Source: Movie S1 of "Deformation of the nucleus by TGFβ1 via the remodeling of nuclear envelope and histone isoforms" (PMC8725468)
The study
The authors grow human cell lines, mainly Huh7 hepatocellular carcinoma cells, with or without the growth factor TGFβ1. They use live imaging, immunostaining and knockdowns to study nuclear shape, the nuclear envelope proteins and the histones.

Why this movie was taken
It is the mock-treated (no TGFβ1) control, paired with a movie of TGFβ1-treated cells. The caption names no treatment; mock is inferred from the figure legend and the pairing. Huh7 cells express mCherry-tagged histone H2B from a plasmid; it marks chromatin and so shows the nucleus, here in greyscale. The rest of the cell is not labelled. Single panel, live-cell confocal imaging at 37 °C and 5% CO2. The printed clock runs from 0 to 6 h over 37 frames, so about 10 min per frame. The legend says recording started after 24 h of TGFβ1 treatment; for this control, a matching start is presumed. Scale bar 10 µm.

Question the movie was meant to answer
What do the shape and outline of the nuclei do over several hours in cells without added TGFβ1?

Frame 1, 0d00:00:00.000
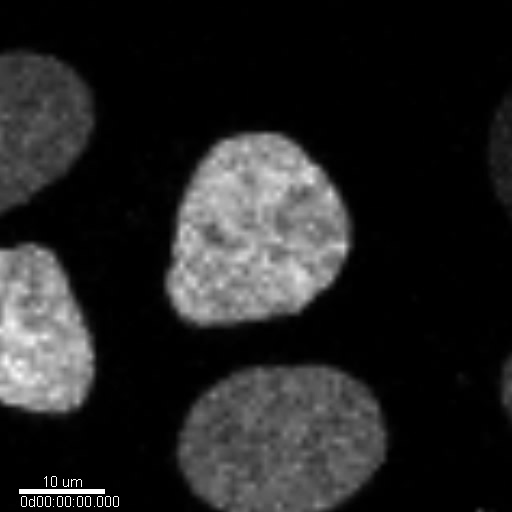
Each Huh7 nucleus is a chromatin-filled compartment whose outline reflects a balance of forces. The lamina and the chromatin tethered to it resist bending, while the cytoskeleton, coupled through LINC complexes, pulls and presses from outside. Only mCherry-H2B is visible here, so the chromatin edge stands in for the envelope; lamina, actin and cell borders must be inferred. TGFβ1 drives hepatocellular carcinoma cells toward a more mesenchymal, contractile state in other work, which could change both sides of that balance. This presumed mock-treated control asks how much nuclear outlines fluctuate without added TGFβ1.

At the start, all the nuclei in view are in interphase: their chromatin is decondensed and finely mottled, with no condensed chromosomes. The central nucleus, a little over 20 µm across, has H2B-poor patches that are probably nucleoli, and brighter, denser chromatin between them. Its contour is mostly smooth, but one side is flattened facing the neighbour below, and a shallow notch sets off a blunt corner, so even unstimulated nuclei are not perfect ovals. The neighbour below is a smoother oval. The nuclei differ severalfold in H2B signal, most likely from unequal plasmid expression rather than DNA content. Whether the notch is stable or transient, one frame cannot say.

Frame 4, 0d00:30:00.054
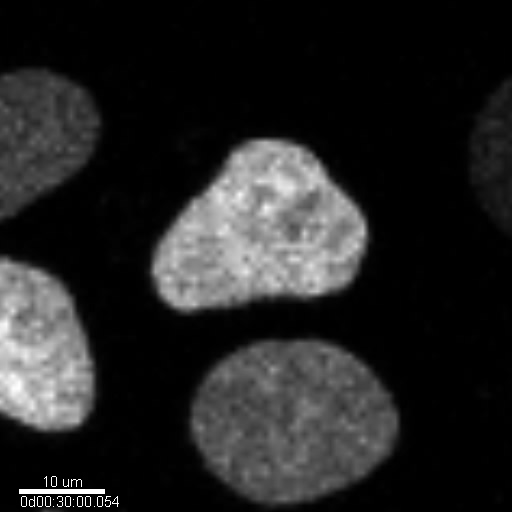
The central nucleus is being reshaped in interphase: over 30 min its broad, blunt contour becomes a rounded triangle with three lobes. The blunt corner moves outward and its notch smooths away by about 20 min, so that notch was transient. Most of the change comes in the last 10 min, when the flanks beside the top lobe cave inward and the side facing the lower neighbour bows in slightly. Its chromatin stays mottled and decondensed, and the H2B-poor, probably nucleolar, region persists on one side, which argues against mitotic entry or apoptosis.

Cytoskeletal forces acting unevenly around the envelope probably drive this, perhaps as the cell shifts or spreads, against a lamina soft enough to yield within minutes. Some of the change could be nuclear tilt through the confocal section. The lower neighbour shifts about 3 µm toward the central nucleus, yet the gap narrows by less than 1 µm because the facing side draws back. That neighbour keeps its smooth oval while it moves, so the strong deformation is specific to the central cell, and added TGFβ1 is apparently not required for it.

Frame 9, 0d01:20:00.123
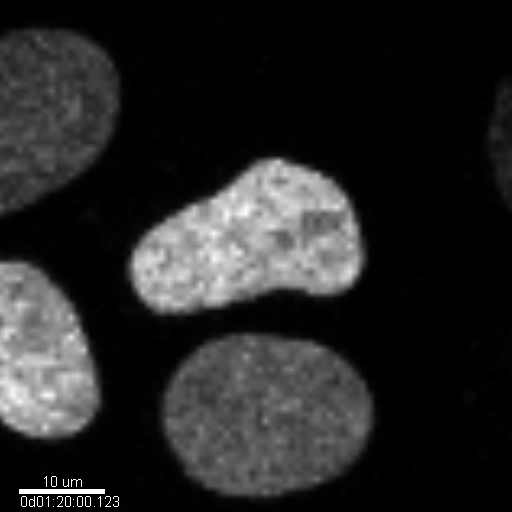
The central nucleus is being stretched and bent along one axis, turning from a three-lobed triangle into a curved, bean-like body about 27 µm long. The lobe on the left extends roughly 2–3 µm while the opposite end hardly moves, so this is lengthening rather than simple drift. The top lobe sinks, and its right flank, caved in at 30 min, rounds out again; that dent was reversible, whereas the left flank stays hollow. The dip facing the lower neighbour deepens gradually, most clearly after 60 min.

Pulling on the extending lobe, with local pressure or restraint at the dip, could produce this; actin bundles or a perinuclear microtubule array are possible sources, both unlabelled. The lower nucleus is probably not pressing directly, because a gap of several micrometres remains. That neighbour shifts about 3 µm yet keeps its smooth oval, so nuclear displacement need not bring strong deformation. The central chromatin remains decondensed and its probable nucleoli persist, consistent with continued interphase.

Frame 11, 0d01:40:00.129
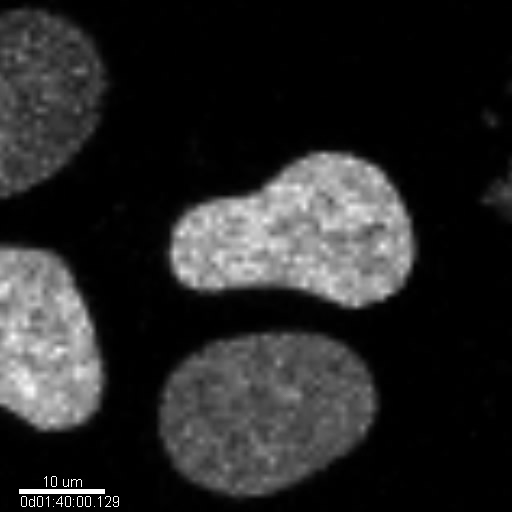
The central nucleus is now moving through its cell rather than only bending: both ends shift about 5 µm away from the left-hand neighbour, reversing the earlier extension. Its broad lobe leads by nearly 3 µm in the first 10 min while the narrow lobe lags and tapers; the narrow lobe then catches up and rounds off. This suggests forward pulling followed by rear release or pushing, and argues against sustained pull on the narrow lobe. Actomyosin or microtubule motors could supply the force.

The left flank's hollow sharpens and the opposite dip shifts toward the trailing lobe, leaving a waist of about 10 µm, perhaps at a cytoskeletal restraint. Its probable nucleoli become harder to trace, so rolling or a changed optical section may contribute. Chromatin remains uncondensed. The left-hand nucleus stays nearly in place with no new dent, so this deformation is again the central cell's own.

Two cells at the edges are changing their chromatin. At the far right, a smooth nuclear edge turns ragged by 1:30 and by 1:40 gives way to separate patches brighter than the nucleus was, which favours chromatin compaction at mitotic entry; fragmentation or a focal shift remains possible. The large upper-left nucleus keeps a smooth border, but its H2B texture coarsens, as it would if chromatin were starting to condense in prophase.

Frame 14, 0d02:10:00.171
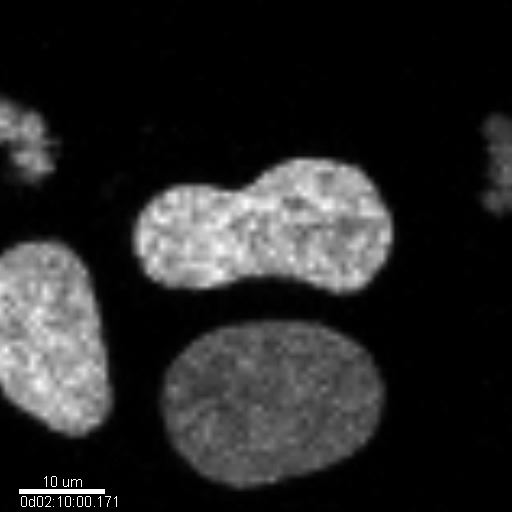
The central nucleus has turned back toward the left-hand neighbour, and its two lobes are becoming more equal. The narrow lobe pushes out nearly 2 µm by 1:50 while the broad end stays nearly still, then both ends travel that way, leaving the nucleus about 30 µm long. The narrow lobe fills out as the broad one slims, probably because chromatin and nucleoplasm shift between them, though tilt could contribute. The waist stays near 10 µm and travels with the broad lobe, so a band or lamina weakness carried by the cell fits better than an obstacle fixed in place. Chromatin remains decondensed, so this hourglass is not division.

Two other cells probably are entering mitosis. The large, granular upper-left nucleus is replaced within 10 min by brighter, lumpy chromatin without a smooth border, as expected when chromosomes condense and the envelope breaks down. At the far right, a compact, ragged bar now favours mitosis over fragmentation, although both are cut off and apoptosis is not excluded. The lower nucleus stays a smooth oval.

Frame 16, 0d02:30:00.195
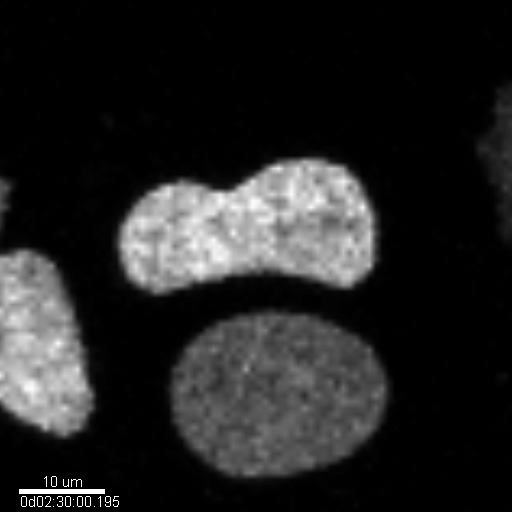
The central nucleus is being carried along as a bent body, without more stretching. Both its ends travel steadily, nearly 2 µm in 20 min, while its length stays near 30 µm and its waist near 10 µm. That is what a moving cell, or a cytoskeletal cage moving with the nucleus, would produce; the waist has now lasted far longer than the early notches. The left-hand nucleus draws back about 2 µm the same way, so the gap between them does not close and even widens slightly to about 7 µm. Neighbouring cells may be moving together here, and part of the travel may be shared drift. The lower nucleus creeps about 1 µm toward the central one and slightly the other way along this axis, so whole-field drift alone does not explain it.

The side facing that neighbour opens into a smoother, wider arc as the narrow lobe's lower corner pushes out and the broad lobe's outer flank flattens. The arc parallels the neighbour's oval across a gap of 4–5 µm, so cytoplasm or a cell border, unlabelled here, might transmit pressure.

Both suspected mitoses remain unresolved. The upper-left chromatin largely leaves view, and the far-right bar vanishes by 2:20, followed by a larger, fainter ragged mass; movement or focus could explain either, and no chromosome separation is visible.

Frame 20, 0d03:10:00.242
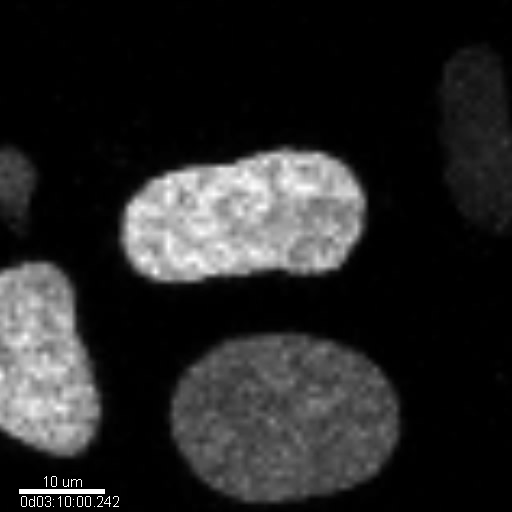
The central nucleus is relaxing out of its hourglass. It is carried toward the left-hand neighbour until about 2:50, then stalls, and between 3:00 and 3:10 its leading end draws back about 1.5 µm. The waist widens from 10 to nearly 13 µm, its notch fills to a shallow step, and the arc below straightens. The long-lasting waist was therefore also reversible, arguing against a fixed lamina defect and for a released cytoskeletal restraint, though tilt may contribute.

The gap to the lower neighbour widens to about 7 µm as the arc flattens, which fits relieved pressure, but the opposite notch filling needs another cause. Meanwhile the left-hand nucleus develops a dent in its flank by 3:10, so indentation is not peculiar to one cell.

The ragged masses at both edges are smooth-edged by 2:50. Envelope reassembly after mitosis fits, but no chromosome separation was seen, and the near-simultaneous change leaves a focal shift possible.

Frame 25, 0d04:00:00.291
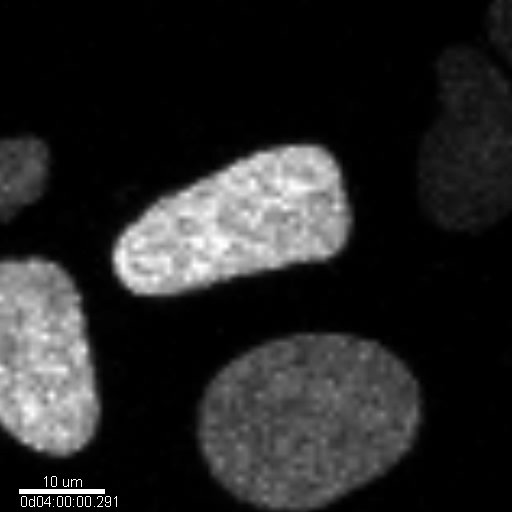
The central nucleus finishes losing its waist and becomes a straight-sided wedge, still about 29 µm long. The loss is not smooth: shallow notches persist on both flanks at 3:20–3:30, then both straighten by 3:40. The narrow end meanwhile swings about 4 µm toward the left-hand neighbour's flank and tapers, and after 3:30 the blunt end follows by about 2 µm. Restraint at the waist has probably given way to tension along the long axis, perhaps with flanking actin bundles, though tilt could help. Its chromatin stays decondensed.

The lower nucleus shifts about 3 µm the opposite way and flattens on its far flank, so its long-lasting oval shape is not fixed. The left-hand nucleus's dent fluctuates and has nearly gone by 4:00.

The dim far-right nucleus gains a notch from 3:40, which separates a small lobe from a broader one. Its smooth outline suggests interphase bending, although overlapping nuclei are possible. Another nucleus, matching it in its very low H2B level, enters view beside it. Because H2B level varies severalfold between cells here, the match makes sister nuclei plausible, but their division was not seen.

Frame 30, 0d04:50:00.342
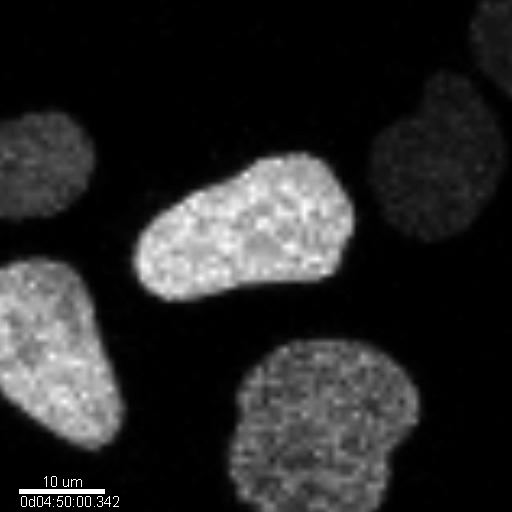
The lower nucleus, a smooth oval until 4:40, is probably entering mitosis: by 4:50 its flanks have caved in and its chromatin has gathered into a coarse, high-contrast mesh. Prophase compaction would explain the texture. In other cells, dynein pulling along microtubules indents the envelope before it breaks down, and condensing chromatin can pull the envelope inward itself, in HeLa cells from late G2 (PMC10338514); either fits the flank hollows. Abrupt interphase buckling or a focal shift remains possible, since discrete chromosomes are not resolved and the border is still defined.

The central nucleus keeps its length near 28–29 µm until 4:40 while it moves over 2 µm away from the left-hand side. The left-hand and lower nuclei shift 1–2 µm the same way, so part of this is shared movement. It then shortens to about 27 µm in the last 10 min as both ends draw in. Shallow hollows return on both flanks, the lower one from 4:10, so the waist was only temporarily lost. Axial tension is probably easing as local restraint returns.

The far-right nucleus advances about 6 µm toward it, against that shared movement, and keeps its notch throughout, so that bend travels with the nucleus. The left-hand nucleus tapers toward its lower tip, while a rounded upper-left nucleus moves into view.

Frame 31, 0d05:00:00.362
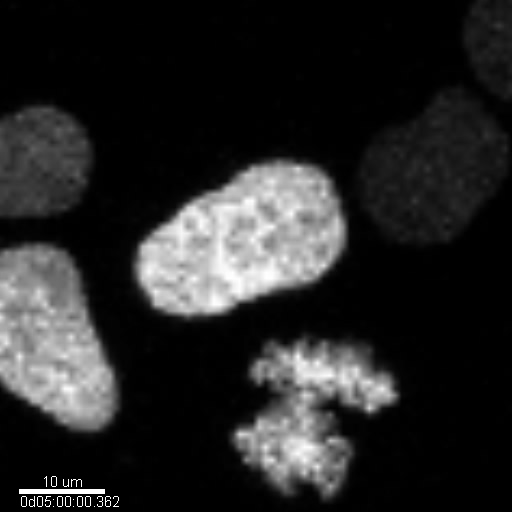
The lower cell has entered mitosis. Its nuclear envelope has evidently broken down, because the defined border is gone within 10 min and the meshed chromatin has condensed into bright, ragged chromosome clumps with projecting arms. This settles the doubt at 4:50: the caved flanks and coarse mesh were late prophase, not interphase buckling. H2B brightens because the same chromatin now fills less space.

The chromosomes form a bar about 17 µm long, joined by a bridge to a second, broader mass. So soon after prophase, this is probably prometaphase congression rather than anaphase. The branched layout could reflect a multipolar spindle, but spindle poles are unlabelled and an ordinary prometaphase tangle could look similar. The similarly ragged edge masses near 2:10 now look more convincingly mitotic.

The central nucleus shortens by another 1 µm or so. Its H2B-poor holes sharpen beside a denser band near the waist, perhaps from local compression or tilt; its smooth border still fits interphase.

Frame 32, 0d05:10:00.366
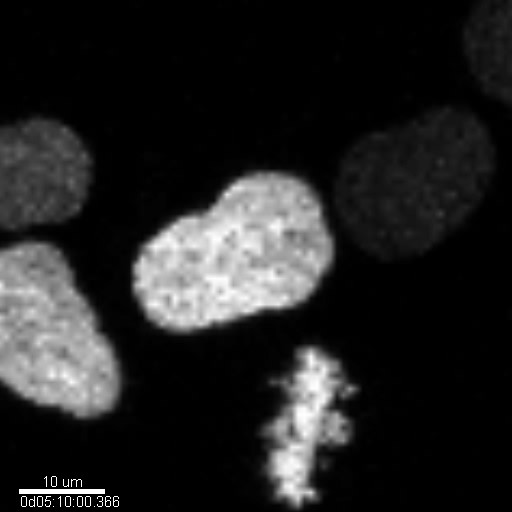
The lower cell is aligning its chromosomes: within 10 min the branched prometaphase mass collapses into one bar about 19 µm long, mostly about 5 µm wide. This looks like a near-complete metaphase plate seen edge-on, built as kinetochore microtubules and chromokinesins move chromosomes to the spindle equator. Side clumps and fine projections suggest late-congressing chromosomes or protruding arms. Two sheets merging into one rules out anaphase at 5:00 and favours a bipolar spindle, although the mid-plate clumps leave a minor extra pole possible. The bar lies across the earlier one, so the spindle may also have rotated.

The far-right nucleus advances nearly 3 µm, almost to the central nucleus, and its long-lived notch opens to a shallow dip. The central nucleus shortens by another 1–2 µm, and its upper notch sharpens as the broad lobe bulges beside it. Axial crowding between cells could contribute, but contact is unlabelled. Its probable nucleoli fade, so tilt remains possible.

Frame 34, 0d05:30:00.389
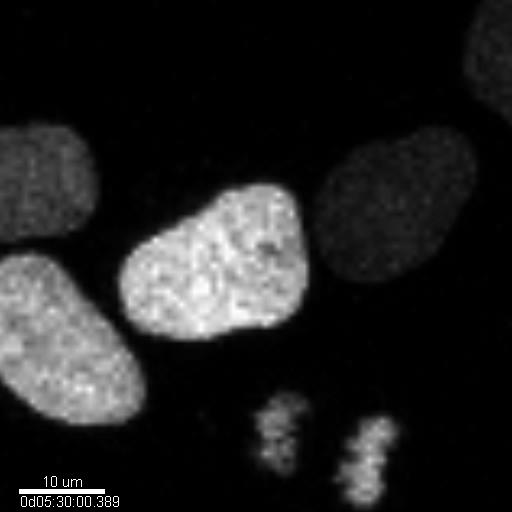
The lower cell has entered anaphase: its sister chromatids have parted into two roughly parallel sets, each about 10 µm long and about 11 µm apart centre to centre. At 5:20 they still form one plate, narrower but kinked, with the side clumps gathered in. Separation therefore happens within the last 10 min, averaging about 1 µm/min or more. In other cells, APC/C triggers cohesin cleavage once kinetochores are attached; fibre shortening and spindle elongation then move the sets apart. Two sets argue strongly against the extra pole considered at 5:10, and no lagging chromosome is visible in this plane. The left set is dimmer, probably from spindle tilt rather than unequal segregation.

The central nucleus loses its upper notch again, mostly by 5:20, and shortens slightly. Its end facing the far-right nucleus flattens as that nucleus follows about 2 µm behind, while the left-hand nucleus smooths into an elongated oval and closes in. Crowding from both sides fits, although cell contacts are unlabelled.

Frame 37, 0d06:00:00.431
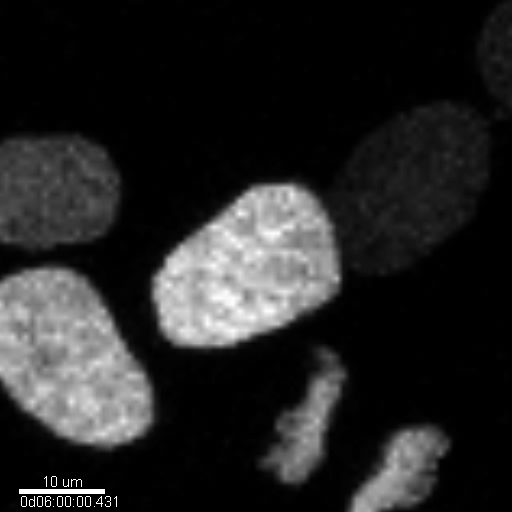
The lower cell is completing chromosome segregation and probably starting telophase. Its sister sets are furthest apart at 5:40, about 15–16 µm, then draw back to roughly 12–13 µm by 6:00, although one set is cut off at the field edge. Anaphase movement was therefore probably over by about 5:40; spindle disassembly and cell respreading could let them settle closer. The sets become nearly equally bright by 5:40, supporting spindle tilt over unequal segregation. Each spreads from a compact bar into a longer, broader band, the fuller one reaching about 16 µm, consistent with early decondensation. Neither has a smooth nuclear outline, so envelope reassembly looks incomplete; cytokinesis is unlabelled.

The central nucleus loses its lower dip and ends as a smooth-sided wedge, moving nearly 4 µm toward the far-right nucleus without lengthening. Shared drift may contribute 1–2 µm. The two outlines meet from about 5:40 and abut along a broad front by 6:00, so these cells are pressed close or slightly overlap in depth. The gap to the left-hand nucleus widens, so squeezing from both sides no longer explains the shortness. The far-right nucleus loses its notch by 5:40 and lengthens into a fuller oval, about 23 by 15 µm. Across this control, interphase outlines bend and recover repeatedly without added TGFβ1.

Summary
Nuclear shape reflects a balance between lamina and chromatin, which resist deformation, and cytoskeletal forces from outside. Only H2B-marked chromatin is visible here, so those forces are inferred. The central Huh7 nucleus stays in interphase while remodelling repeatedly. It is compact at 0:00, three-lobed by 0:30, bean-shaped by 1:20, and waisted from about 1:40 to 2:50, reaching roughly 30 µm long. It then relaxes into a wedge by 4:00. Shallow notches return from 4:10 and disappear by 6:00, when the nucleus is shorter and smooth-sided and abuts the far-right nucleus. Its area in view falls by about a sixth while its mean H2B signal rises by about a fifth, so it probably ends more compact or thicker. It also moves back and forth, consistent with active cytoskeletal forces, though some shifts are shared with neighbours.

The lower nucleus stays a smooth oval until 4:40, then enters mitosis: late prophase at 4:50, chromosome clumps at 5:00, a plate by 5:10, separated sister sets at 5:30 and probable early telophase by 6:00. Two cells at the edges probably divided earlier, beginning around 1:40–1:50, although no chromosome separation was seen. Smooth-edged nuclei are present there by 2:50, with H2B levels close to those of the nuclei seen before.

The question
The movie answers this partly. In cells without added TGFβ1 (the treatment is inferred), interphase outlines stay smooth-edged but are not fixed. The central nucleus bends broadly and reversibly, with notches lasting minutes to over an hour (0:00, 1:40, 3:10, 5:00, 6:00). The left-hand and far-right nuclei also dent and recover, while the lower one remains nearly oval until mitosis. No persistent small blebs or fragmentation of an interphase nucleus are evident. In the paired TGFβ1 movie, by contrast, interphase nuclei put out rounded buds about 5–6 µm across within the first 4–6 h. The loss of outline at 5:00 is mitotic and should be excluded from shape scoring. One optical plane, few nuclei and possible tilt limit the answer, and one pair of movies cannot establish a TGFβ1 effect.

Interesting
1. The central nucleus's waist travels with it, fades, and partly returns. A transient actin or microtubule restraint might cause this. I am confident of the shape change, less of the cause. Image labelled actin, microtubules and lamin in 3D, then inhibit myosin II or disrupt LINC complexes.

2. The lower nucleus and probably the upper-left one were smooth before mitosis, while the central nucleus, which did not divide, deformed strongly. H2B level alone is an unlikely reason: the left-hand nucleus, nearly as bright as the central one, deforms less, and the dimmest nucleus, at the far right, is notched. Cell-cycle stage might matter, but HeLa nuclei show more inward fluctuation in late G2 (PMC10338514), so simple G2 stiffening is doubtful. Confidence is low with so few nuclei. Add a cell-cycle reporter and compare shape at each stage.

3. The dim far-right nucleus, possibly newly post-mitotic, keeps a notch from 3:40 to about 5:30, then rounds. Slow lamina maturation after division could explain this. Confidence is low because its lineage is unproven; its H2B level matches the nucleus seen there before the probable mitosis and a second nucleus beside it. Track daughters from anaphase with a lamin reporter, and measure shape recovery after lamin A/C knockdown.

